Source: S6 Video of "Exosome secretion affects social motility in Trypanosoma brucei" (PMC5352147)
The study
The authors work with procyclic (insect-stage) T. brucei, which migrate as groups on semi-solid agarose and form projections radiating from the colony (social motility). They collect exosomes, small secreted vesicles, from stressed parasites and test what these vesicles do to migrating parasites.

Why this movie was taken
It is one of a set in which different materials are placed near the tip of a projection of a wild-type colony about 3 days after plating. Here the material is exosomes exposed to 65°C for half an hour; the black arrow labelled "HDE spot" (presumably heat-damaged exosomes) marks where they were placed. The source cells of these exosomes are not stated for this movie, but are probably SmD1-silenced parasites. Other movies in the set show an untreated projection and other preparations. Single greyscale view, no fluorescent marker described, filmed at room temperature. The printed clock runs from 00:00 to 04:58 hrs (60 frames, about 5 min apart). Scale bar 200 µm.

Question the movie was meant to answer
How, if at all, does the edge of a wild-type projection respond over time to a spot of heat-treated exosomes?

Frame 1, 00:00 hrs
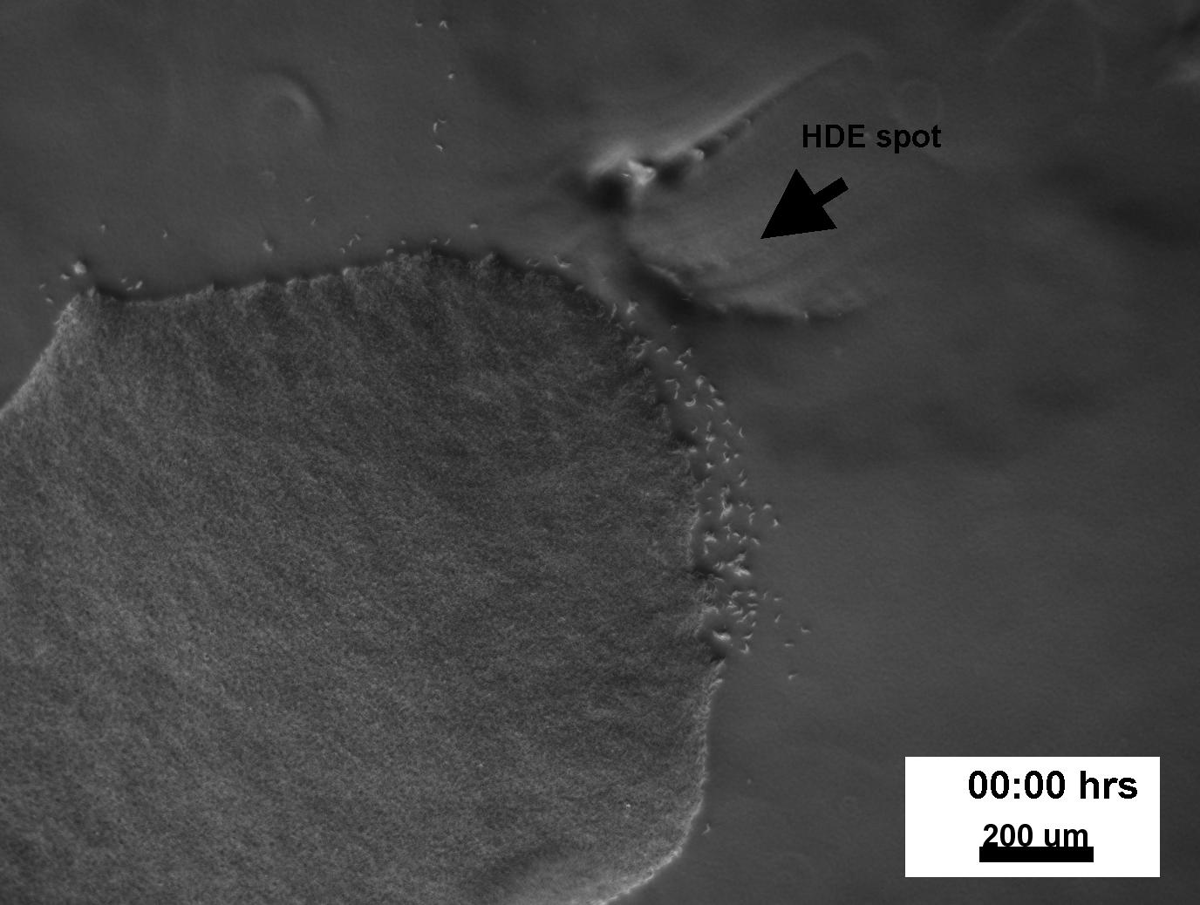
Procyclic trypanosomes, each driven by a beating flagellum attached along its body, are packed at the tip of a colony projection on moist agarose. In social motility the cells advance together within a shared film of fluid. Such projections are known to steer away from other colonies, and more recent work links this to pH gradients made by the parasites' metabolism and sensed through cAMP signalling in the flagellum. Exosomes are another candidate signal. Heating at 65°C should damage heat-sensitive proteins and perhaps the vesicles themselves, so this spot asks whether any effect needs intact exosomes.

At time zero the community is dense and continuous up to its margin, which is smooth and well bounded on the flank farthest from the spot. The shoulder below the spot is more ragged, and beyond it lies a band of separate bodies, roughly 100 µm wide, many about 20 µm long and so consistent with single cells or small clusters. They may be scouts, cells displaced by the added liquid, or cells left behind by a shifting edge; one frame cannot decide. Ridges around the spot are probably agarose disturbed during application, within about 100–150 µm of the margin, and could themselves obstruct cells. No response can be judged yet.

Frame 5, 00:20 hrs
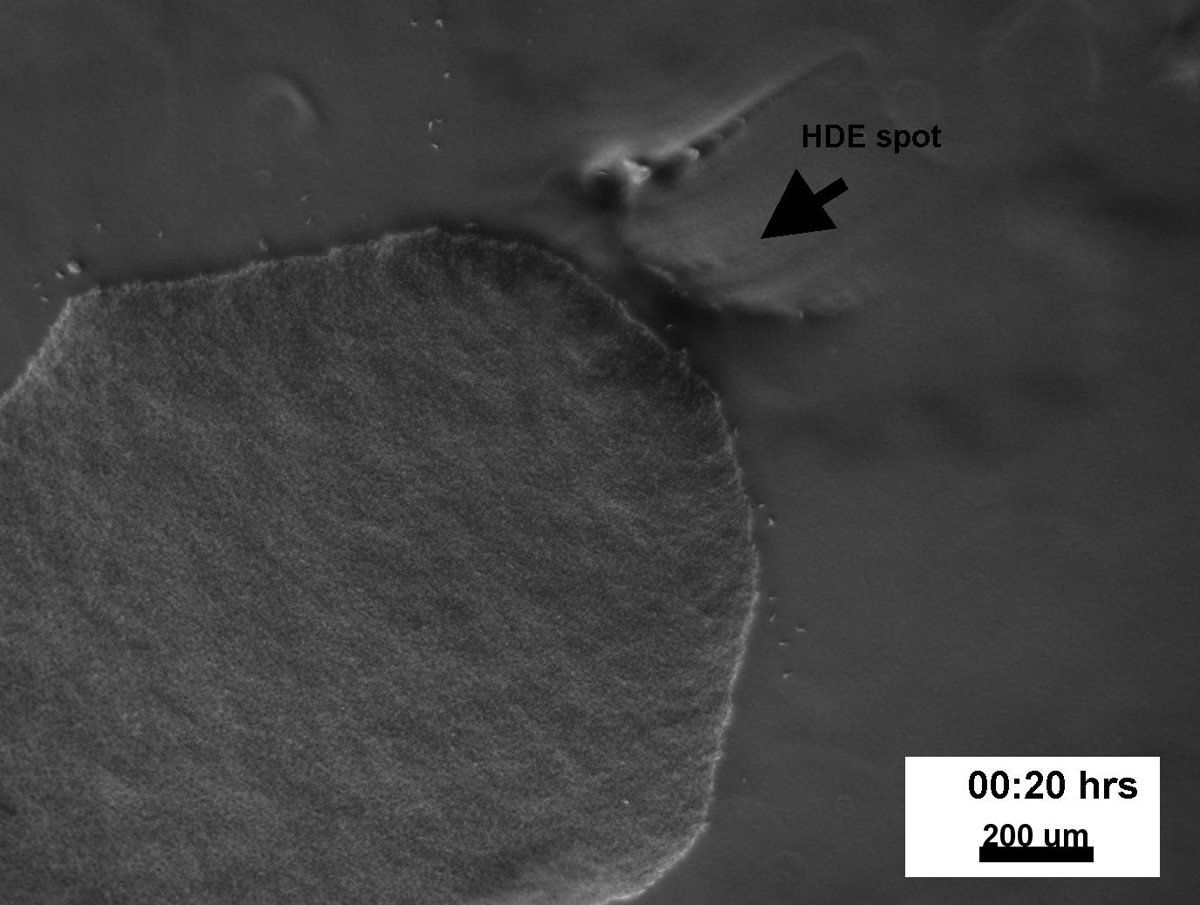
The community is closing its ragged shoulder. The dense mass of parasites advances about 70–100 µm where the scattered bodies lay, mostly in the first 15 minutes, then slows as a smooth, continuous margin forms. The upper edge moves out by roughly 30–55 µm and the lower flank by about 30 µm, while the far upper corner stays put.

The scattered bodies are overtaken rather than leading: those just beyond the new margin have stayed in place. This weakens the scout idea and favours stranded cells. In contrast, one elongated body in the pit beside the spot lies in a new place and at a new angle in every frame, so it is probably a live parasite swimming in a pocket of fluid.

Because the advance slows near the band's outer limit, the shoulder is probably reoccupying ground lost when the edge receded, perhaps during application. The smaller gains elsewhere suggest that ordinary outward spreading runs alongside this refilling.

The margin facing the spot also moves toward it, so the heated material causes no visible repulsion yet. This need not be attraction, since refilling and general spreading explain it equally well. The real test is whether the edge keeps going past the stranded band.

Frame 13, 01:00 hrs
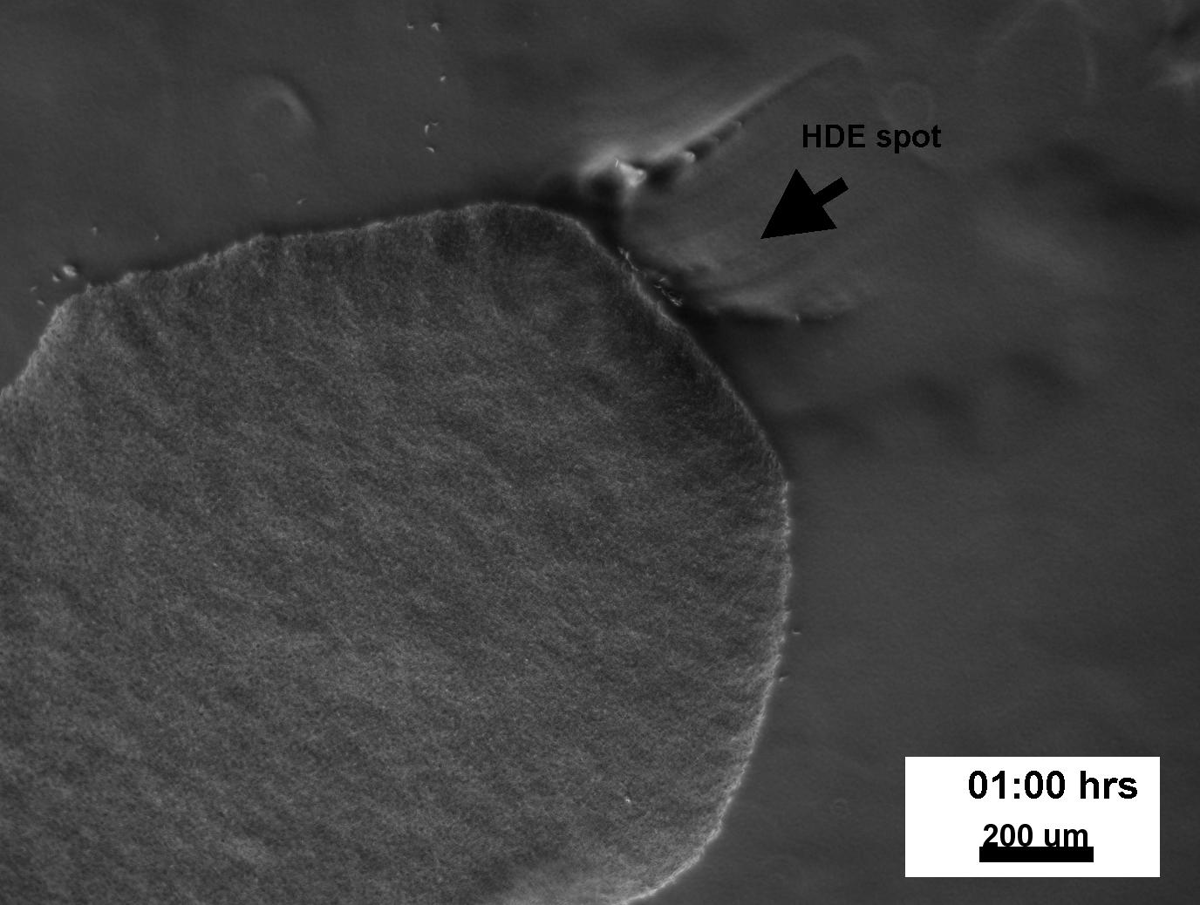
The community keeps expanding outward as a coherent group, including toward the heat-treated spot. The parasites on the spot-facing margin advance roughly 60–70 µm in 40 minutes, similar to the shoulder below it, and the lower flank also moves out, somewhat less. Progress is gradual, about 1.5 µm/min, slower than the initial refilling. Sustained flagellar swimming within a shared fluid film probably drives it, with cells arriving from behind.

Next to the shoulder, the margin has overtaken several stranded bodies, while the outermost sit at its rim. Refilling therefore becomes a less complete explanation, although the edge has barely passed the band.

Facing the spot, the ragged front becomes smooth and flattens as it reaches the disturbed agarose. A row of small bright bodies or streaks appears just outside it at the end, possibly escaping cells or newly wetted ridges. The parasites show no visible avoidance, but similar advance elsewhere argues against specific attraction; the flattening may simply reflect the ridge restraining the fluid edge.

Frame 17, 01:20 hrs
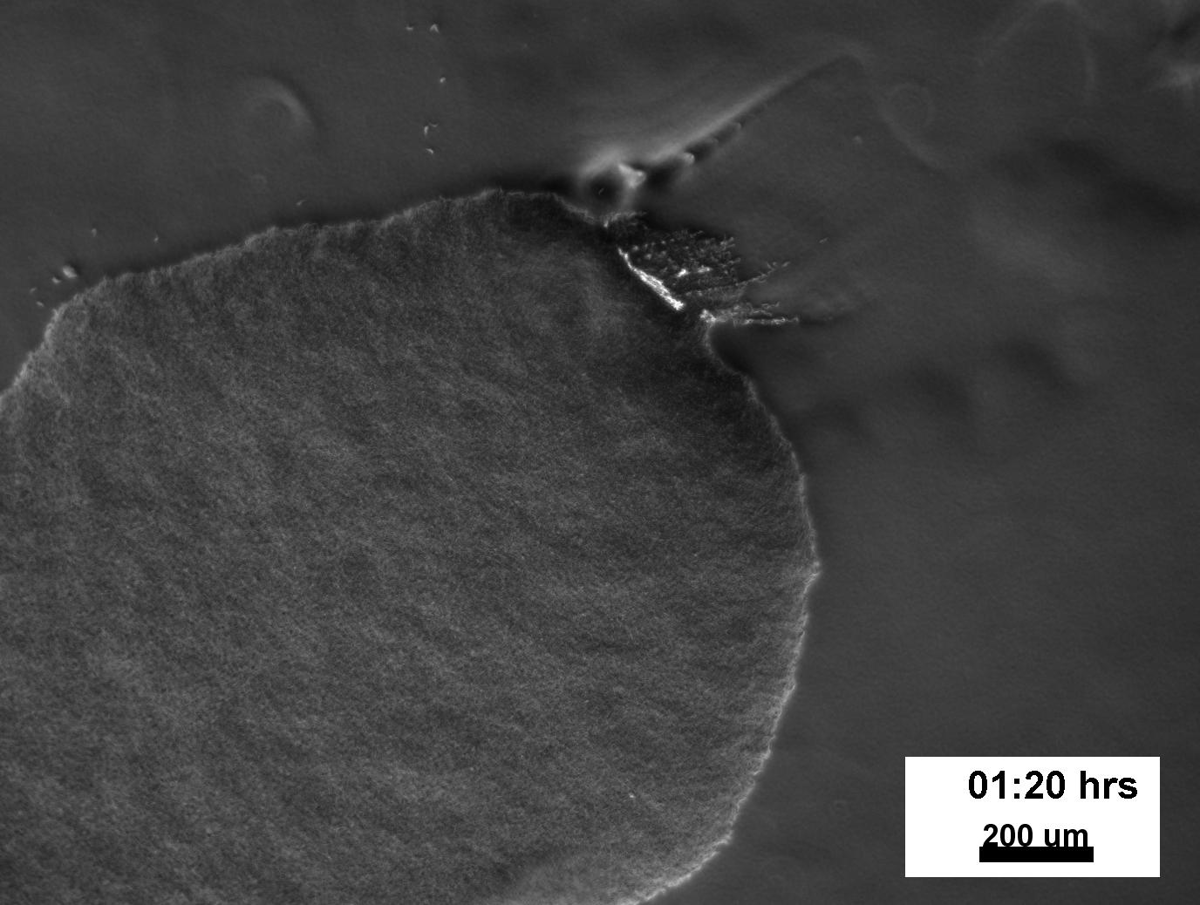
The community breaches its margin facing the heat-treated spot, sending thin streams of what are probably parasites onto the disturbed agarose. A strip about 140 µm long brightens at the contact within five minutes and stays put. Streaks then fan out beyond it, the longest covering roughly 140 µm in five minutes before slowing; a second shoots along the lower ridge in the last interval. The rest of the margin advances only about 25–55 µm in all 20 minutes.

This burst is much faster than the group's advance and follows lines in the agarose. Fluid is therefore probably wicking into grooves, carrying cells or letting them swim in; one greyscale view cannot separate these, and some brightness may be wetted agarose. The smooth margin becomes indented beside the breach, which could be the ridges pinning the fluid edge or mild local inhibition.

The earlier row of bright bodies now looks like the start of this breach. Nothing here shows that the heated exosomes repel the parasites, and grooves explain the entry without attraction.

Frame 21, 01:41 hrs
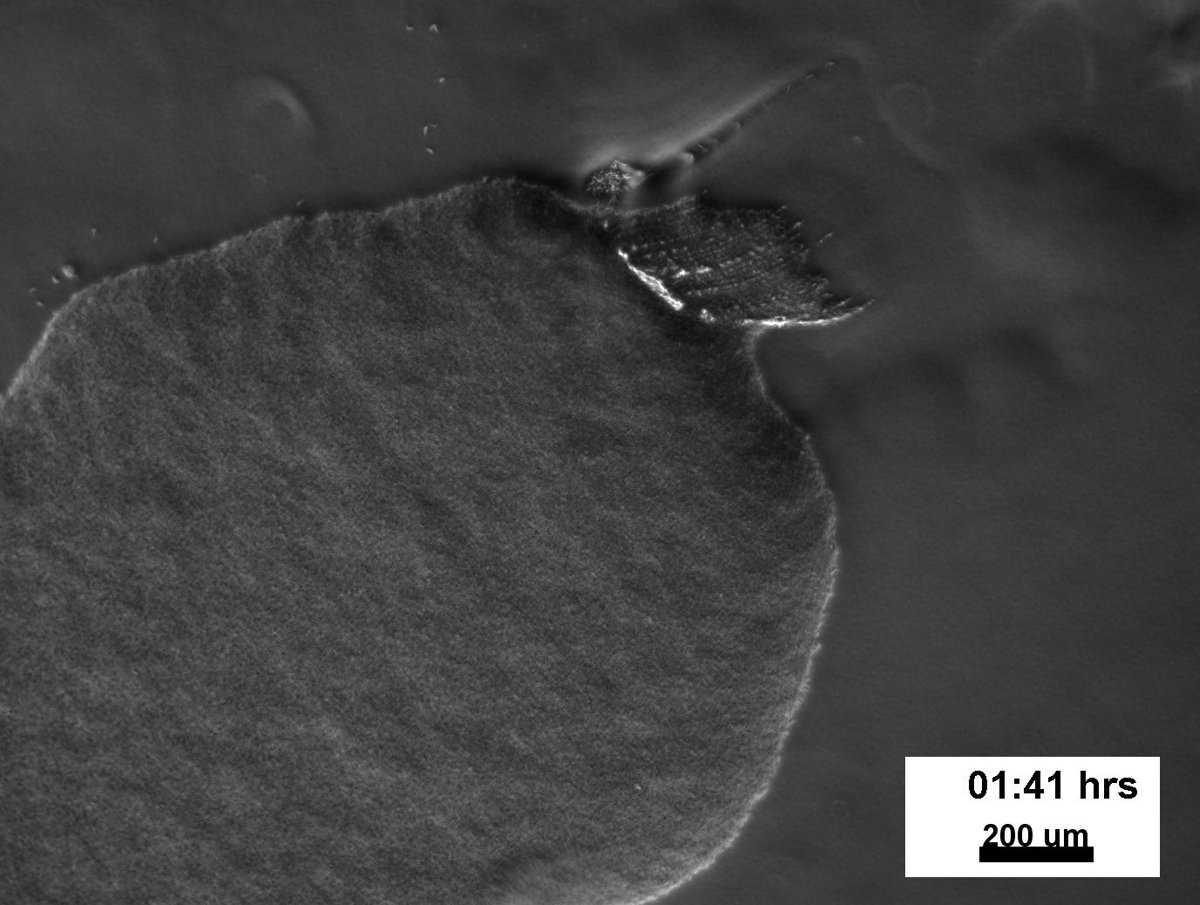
The parasites turn the breach into a broad lobe of the community and pass over the place marked as the heat-treated spot, reaching it by about 01:25–01:30. The lobe grows without a pause, from roughly 34,000 to 64,000 µm² in 20 minutes. At first the middle of its front runs ahead while gaps between streaks fill; then its upper corner and the sector above the lower ridge catch up. Most of the front gains 100 µm or more, against about 40 µm at the right shoulder. As grainy texture now fills the lobe, wetted agarose alone is less likely. Its rows still follow the surface, so grooves and shared fluid probably guide the cells.

In the last ten minutes, the upper margin joins the lobe in a continuous edge and reaches the lip of the pit, which fills with elongated bodies, probably individual parasites. Single bodies also appear along the long groove beyond it, some already near its far end. They run hundreds of micrometres ahead of the pit, so cells can leave the group where a wet channel lets them swim or be carried.

The community also creeps roughly 80 µm along the underside of the lower ridge. The notch below it deepens because both sides outpace its middle, which still advances; pinning or uneven spreading therefore explains it better than local inhibition. Entry across the marked place without visible retreat argues against strong repulsion by the heated exosomes, but not for attraction.

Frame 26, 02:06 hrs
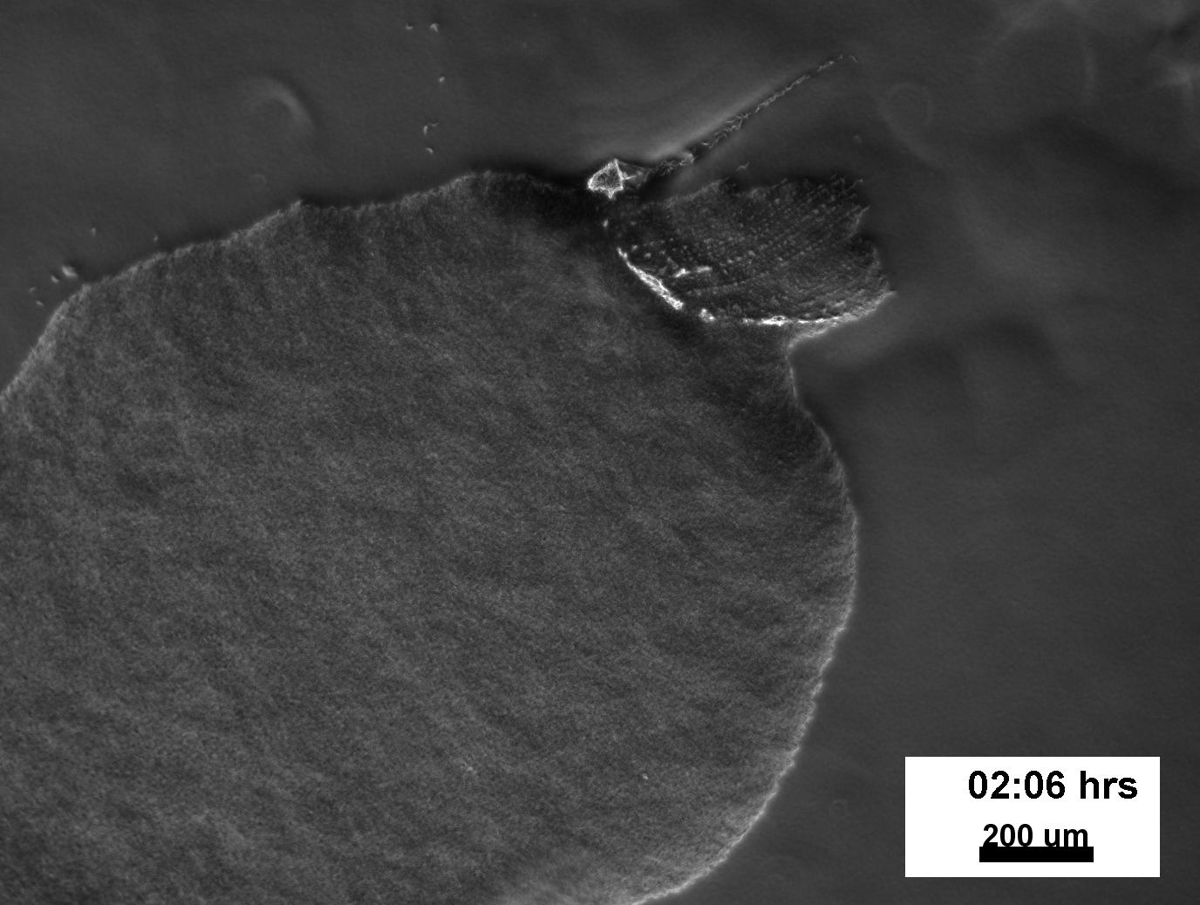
The parasites keep colonising the disturbed agarose, but the lobe now spreads more evenly. Its lagging upper corner advances roughly 120–150 µm, fastest midway, while its leading tip on the lower ridge gains only about 40 µm. The streaky front therefore becomes broad and blunt, as expected if cells and fluid from behind fill the space between guiding grooves.

The notch below the lobe now starts to close: its floor moves outward about 60 µm, more than the right shoulder (30–40 µm), and the community follows the underside of the ridge. This strengthens the case for temporary pinning over lasting inhibition.

The few separate bodies in the long groove multiply until they line it from the pit to its far end, about 400 µm away. They are the length of single parasites and are arranged differently in successive frames, so they are probably parasites swimming or carried along this wet channel. The pit's bright bodies become concentrated at its rim; crowding there or a changing fluid level could explain this. The heated exosomes still cause no visible retreat, and uneven agarose still explains the directional bias.

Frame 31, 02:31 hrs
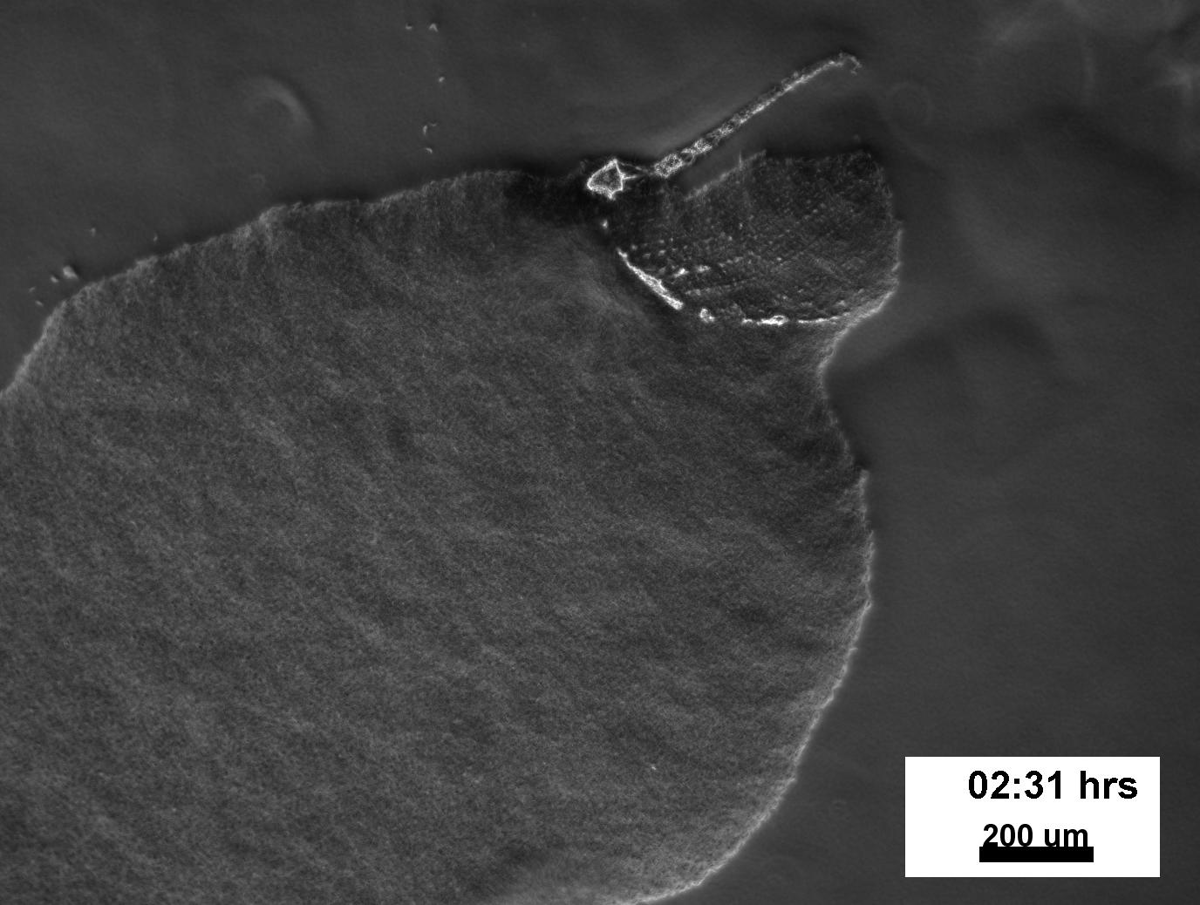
The parasites now fill the wet groove running from the pit: fine beads thicken into a dense, grainy strand that still ends at the groove's original tip. Cells, fluid or both keep entering, but the strand does not visibly spill onto the surrounding agarose, so the groove's edges probably confine the shared film.

The lobe slows as its front becomes rounder and more continuous. Its upper and outer parts gain about 40–60 µm, while the former leading tip on the lower ridge barely moves. The cells are probably passing from groove-guided spreading back to ordinary group advance; a limited fluid supply or local inhibition at the tip cannot be excluded.

Below the lobe, the notch floor advances roughly 60 µm, against 25–30 µm at the right shoulder, so the indentation keeps opening out into a shallow curve. This further supports temporary pinning. The heated exosomes still provoke no visible retreat, and the community keeps the ground it has occupied.

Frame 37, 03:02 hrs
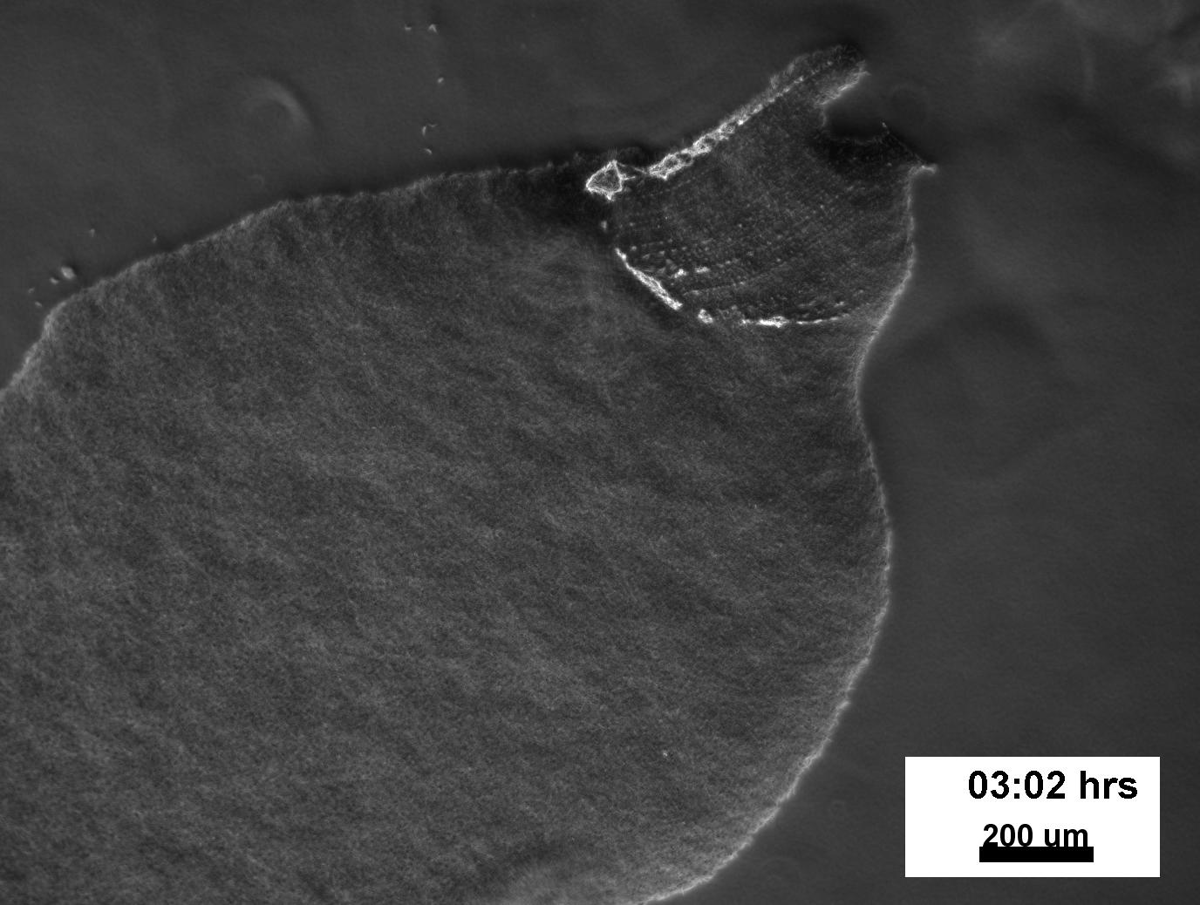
The parasites break out of the groove and rejoin the lobe, enclosing more of the disturbed agarose. For about 25 minutes the strand's outer half slowly widens, while its tip hardly extends; the earlier idea that the groove's edges confine the film therefore holds only temporarily. Meanwhile the gap between strand and lobe closes from its inner end, like a zip, as the lobe reaches the inner half of the groove. Within the last five minutes the junction suddenly runs about 100 µm further out, across a gap still roughly 50–70 µm wide. That jump is far faster than group advance, so the two fluid films probably touched and coalesced, carrying cells along.

An unfilled bay remains at the outer end, with a thin streak reaching about 40 µm past the lobe. The lobe's corner beside the bay, already dark at its leading rim, loses most of its grain, perhaps because fluid and cells were drawn into the bridge, though a changed surface slope could look similar.

Below, the notch floor advances about 60 µm against 40 µm at the right shoulder, so pinning continues to ease. No retreat from the heated exosomes is visible, and capillary merging cannot be read as attraction.

